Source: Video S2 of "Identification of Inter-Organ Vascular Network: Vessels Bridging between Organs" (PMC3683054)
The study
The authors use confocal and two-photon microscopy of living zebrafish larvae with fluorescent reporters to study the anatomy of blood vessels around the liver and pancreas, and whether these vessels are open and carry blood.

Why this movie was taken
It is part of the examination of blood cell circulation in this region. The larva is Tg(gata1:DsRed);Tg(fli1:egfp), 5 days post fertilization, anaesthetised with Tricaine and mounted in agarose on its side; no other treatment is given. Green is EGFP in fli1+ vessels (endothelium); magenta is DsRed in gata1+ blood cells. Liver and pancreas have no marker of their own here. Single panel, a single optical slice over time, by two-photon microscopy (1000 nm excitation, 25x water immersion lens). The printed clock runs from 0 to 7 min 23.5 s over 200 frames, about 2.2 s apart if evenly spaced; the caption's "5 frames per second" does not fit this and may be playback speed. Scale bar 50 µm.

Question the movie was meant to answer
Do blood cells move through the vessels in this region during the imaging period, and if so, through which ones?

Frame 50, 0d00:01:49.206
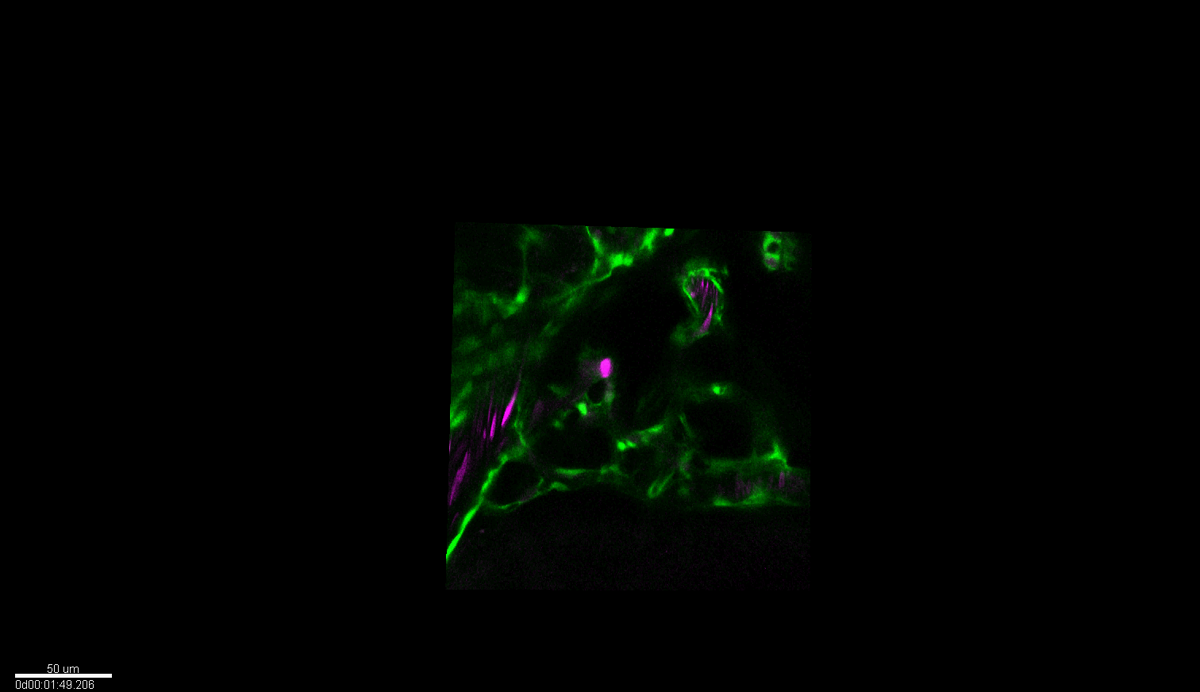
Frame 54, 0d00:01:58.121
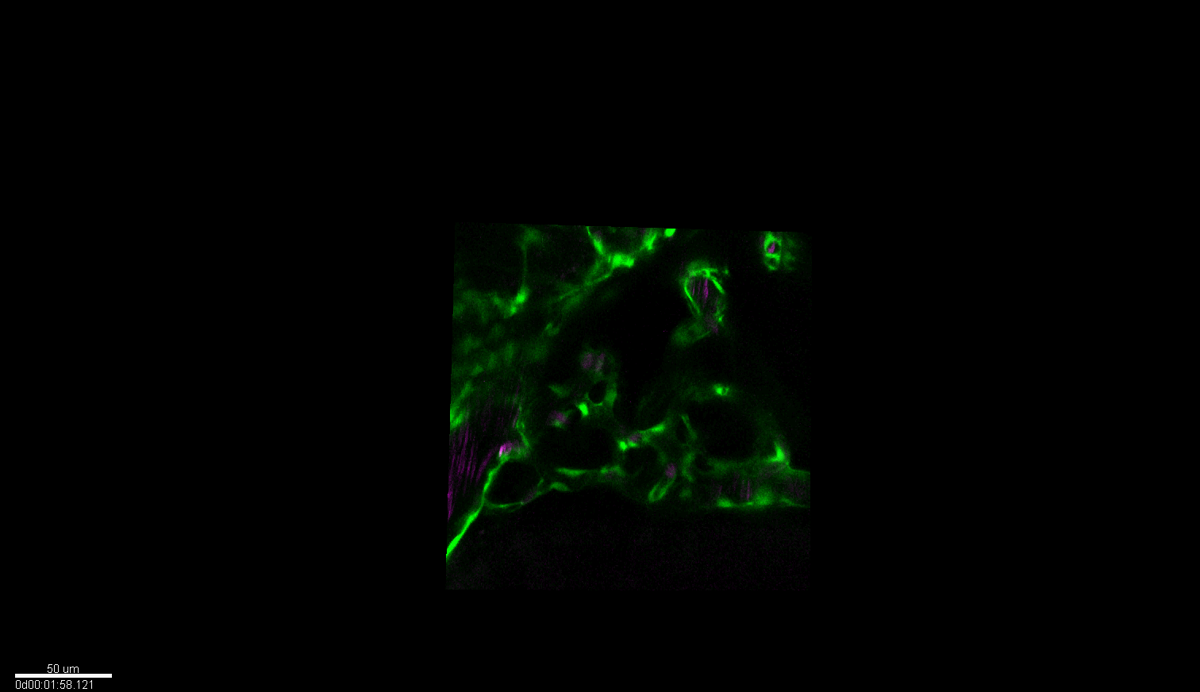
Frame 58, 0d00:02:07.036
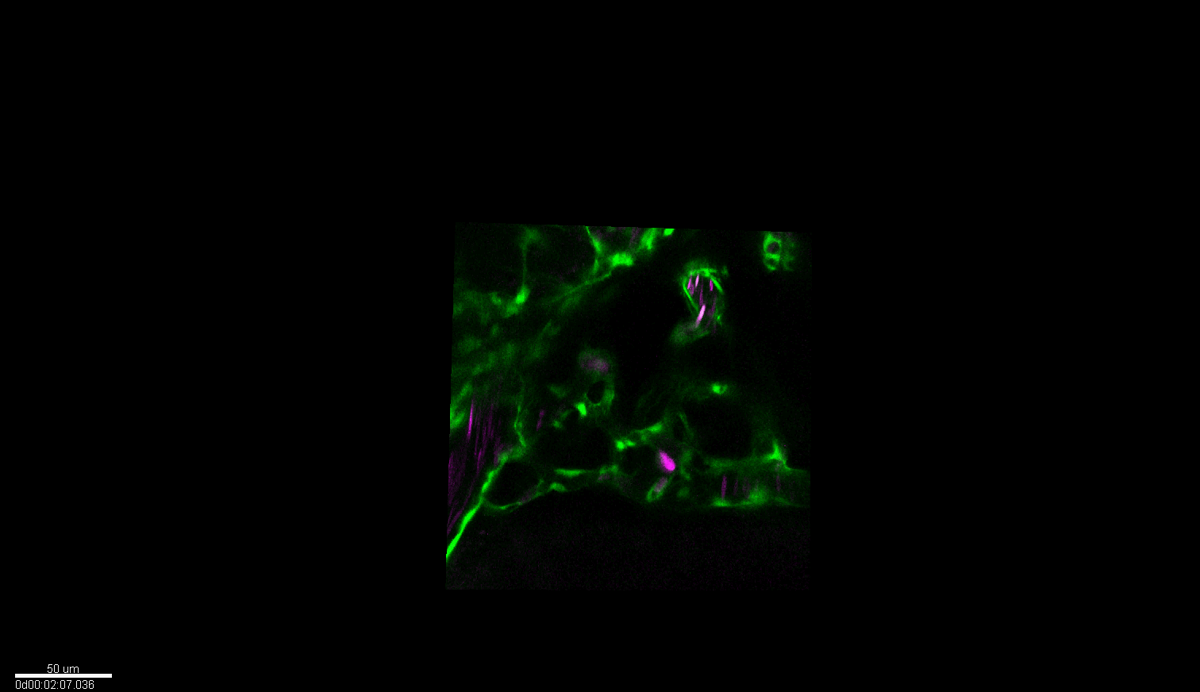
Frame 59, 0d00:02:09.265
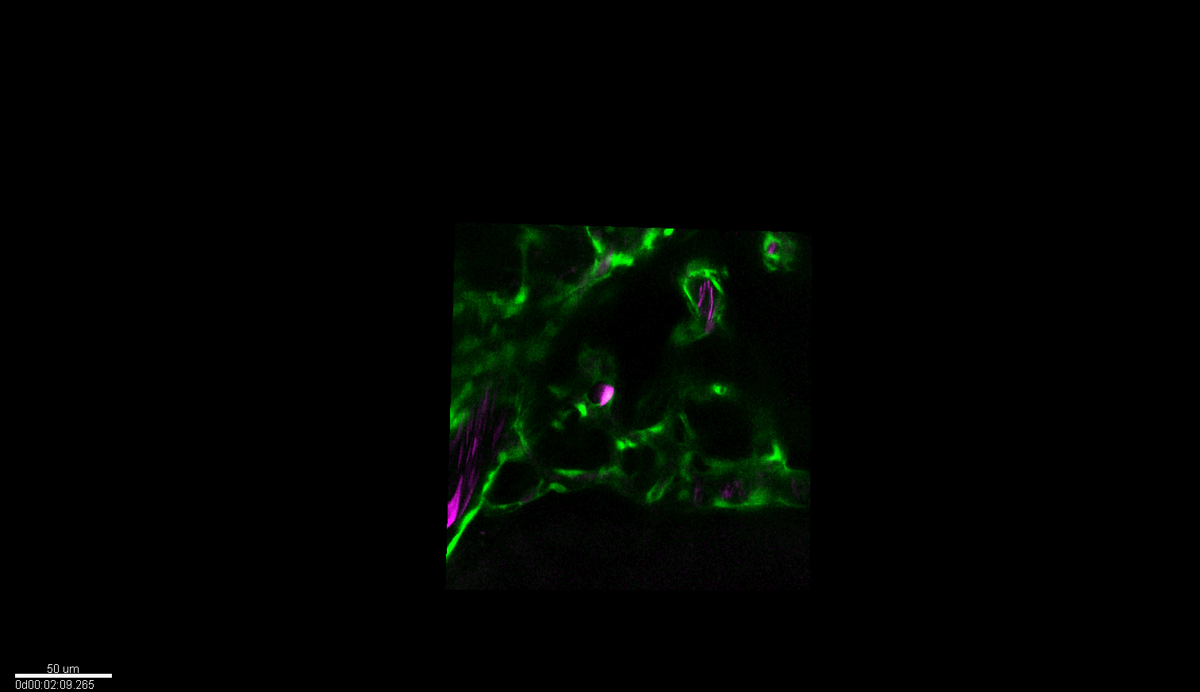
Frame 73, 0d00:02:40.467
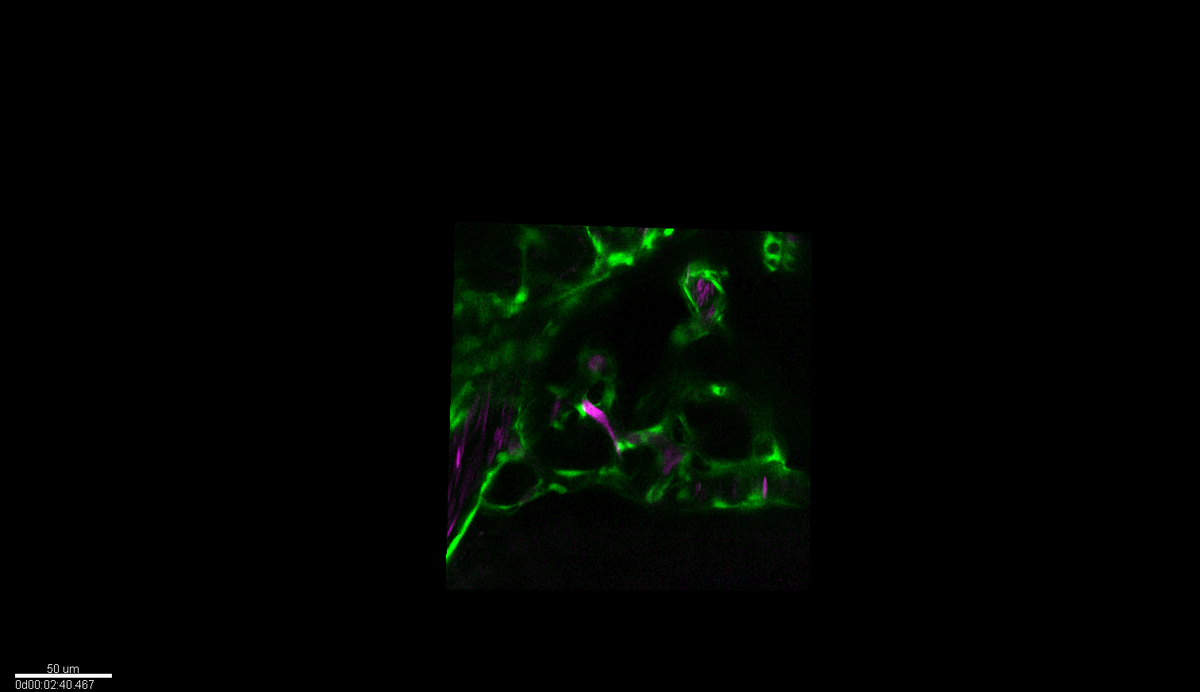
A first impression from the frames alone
The ringed profile's dark centre may be a tissue post with vessels around it, not a rarely used lumen. The notes treat the dark centre as a lumen that cells seldom enter. Yet weak DsRed overlaps the EGFP band on the ring's right side in frames 50, 63, 80 and 120, runs beneath the ring in frame 123, and passes its left side in frames 171 and 182. Cells therefore appear around the centre much more often than in it. This pattern fits a small loop of capillary around an unlabelled cell or a tissue pillar. The clear cell in frame 59, lying in the right half of the ring, is the main counter-evidence, unless it was squeezing between a post and the right wall or lay slightly above it. If it is a post, the plasma-skimming explanation in the summary is unnecessary; posts of this kind also occur where vessels divide by intussusception, but no such process is visible here.

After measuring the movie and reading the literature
Blood goes around the ring, not through it
In a movie of one living zebrafish larva, blood cells pass around a dark spot about 8 µm wide near the liver but signal from a cell clearly reaches into it in only 1 of 200 frames, so the spot is more likely ordinary tissue enclosed by tiny vessels than a vessel that is seldom used.

The deciding tests for this ring (plasma tracer, z-stack, tissue marker) cannot be run on a two-colour single slice. What can be tested is where the blood cells go. A lumen should sometimes hold cells; a tissue island should not.

The first reader asked for a projection of blood-cell signal over all 200 frames. In it cells fill the surroundings and the core stays dark except where the frame 59 cell overlaps its right side. The core is about 8.2 µm across. Mean red above 8 occurs in 20 of 200 frames in the EGFP band on its right, 37 on its left, 83 beneath and 149 in the lobe above, but in 1 of 200 in the core. Four unlabelled islands of the mesh score 0 each, and two small ringed lumens score 133 and 65, so the measurement can see cells in a lumen. The contrast holds at other thresholds. Drift is under one pixel and the band has little red between passages, so neither movement nor bleed-through explains it.

Frame 59 was the reader's counter-evidence. Of that cell's 169 pixels at half maximum, 128 lie in the band and 3 in the core. Haze covers 43% of the core, but its length is similar to that around other bright cells. I infer a cell squeezing past the island and overlapping its edge in depth. Against my reading, faint core signal is slightly more frequent than in islands (3 frames above 2, against 0 to 2), and the core's edge often catches some rim signal. Cells are scarcest at the upper right, so a closed loop is not shown, and no flow order can be read.

I put the post reading at about 0.85 and a lumen carrying only plasma at about 0.10. Plasma skimming is then unnecessary for this one ring. What the tissue is remains unknown: hepatocyte, part of one, another cell or a duct.

The paper asks whether named vessels carry cells. Fig. 4 shows the ring unmarked; the other figures do not treat it, and the passages read do not mention it. Tracer images of another larva show a perfused mesh with unfilled holes nearby. Endothelium surrounding hepatocytes is described in larval zebrafish (PMC2564926), and in the caudal plexus, imaged with the same reporters, structures above 4 µm are classed as meshes and not pillars (PMC10706262). By size this is a mesh. Nothing in seven minutes suggests vessel splitting. The result is ordinary and mainly corrects a misreading.

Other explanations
1. Lumen carrying plasma with almost no cells (plasma skimming), about 0.10. For: thin EGFP lining at the bottom; frame 59 haze; no plasma tracer to exclude it. Against: 0 clear core events in the other 199 frames, although the adjoining band carries cells in 20 and an 8 µm lumen would admit cells that pass the band, about 3.5 µm wide by event profile.
2. Blind pocket or fold entered by the frame 59 cell, about 0.04. For: left bulge. Against: 1 of 200 frames; 3 of 169 cell px in the core.
3. Artefact, about 0.01: drift is under 1 px, band red is low between passages, frames always differ.
Sub-case of the post, not a competitor: origin by intussusception, about 0.04. No splitting is seen in 7 min and 8.2 µm exceeds the ≤4 µm pillar class; its formation lies outside the movie and is untested.

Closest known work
Nearest, PMC10706262 (opened, passages): zebrafish caudal vein plexus with the same pair of reporters (fli1a:EGFP, gata1:DsRed). Same: vessel segments encircle unlabelled meshes; pillars (≤4 µm) are separated from intercapillary meshes (>4 µm), and meshes have a sand-clock or biconcave profile. By that size rule this ring is a mesh. Differs: other vessel bed, 28-48 hpf, z-stacks.
PMC2564926 (opened, passages): endothelium surrounds and enters hepatocyte groups to form sinusoids in larval liver, enlarged by 120 hpf. Same: vessels around parenchyma, same organ and age. Differs: no count of blood cells around one island.
PMC6026200 and PMC8669669 (abstracts only): pillars in the caudal plexus; capillary meshes enclosing tissue islands in chick.
Left as new: only the frame counts for this one ring.

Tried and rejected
Drift, EGFP bleed-through and repeated frames as causes of the rim signal. Time correlation between rim segments: all lag-1 rim-to-rim values are 0.14 or smaller in size, so no flow order can be read at 2.2 s per frame. My first impression that the frame 59 haze is longer than ordinary blur was not borne out in a check and is withdrawn. The left-half count in frame 59 depends on the mask (9.8 in a check, not above 8). A first flood-fill of the core leaked to the left (423 px) and was replaced. The first crop missed the ring.

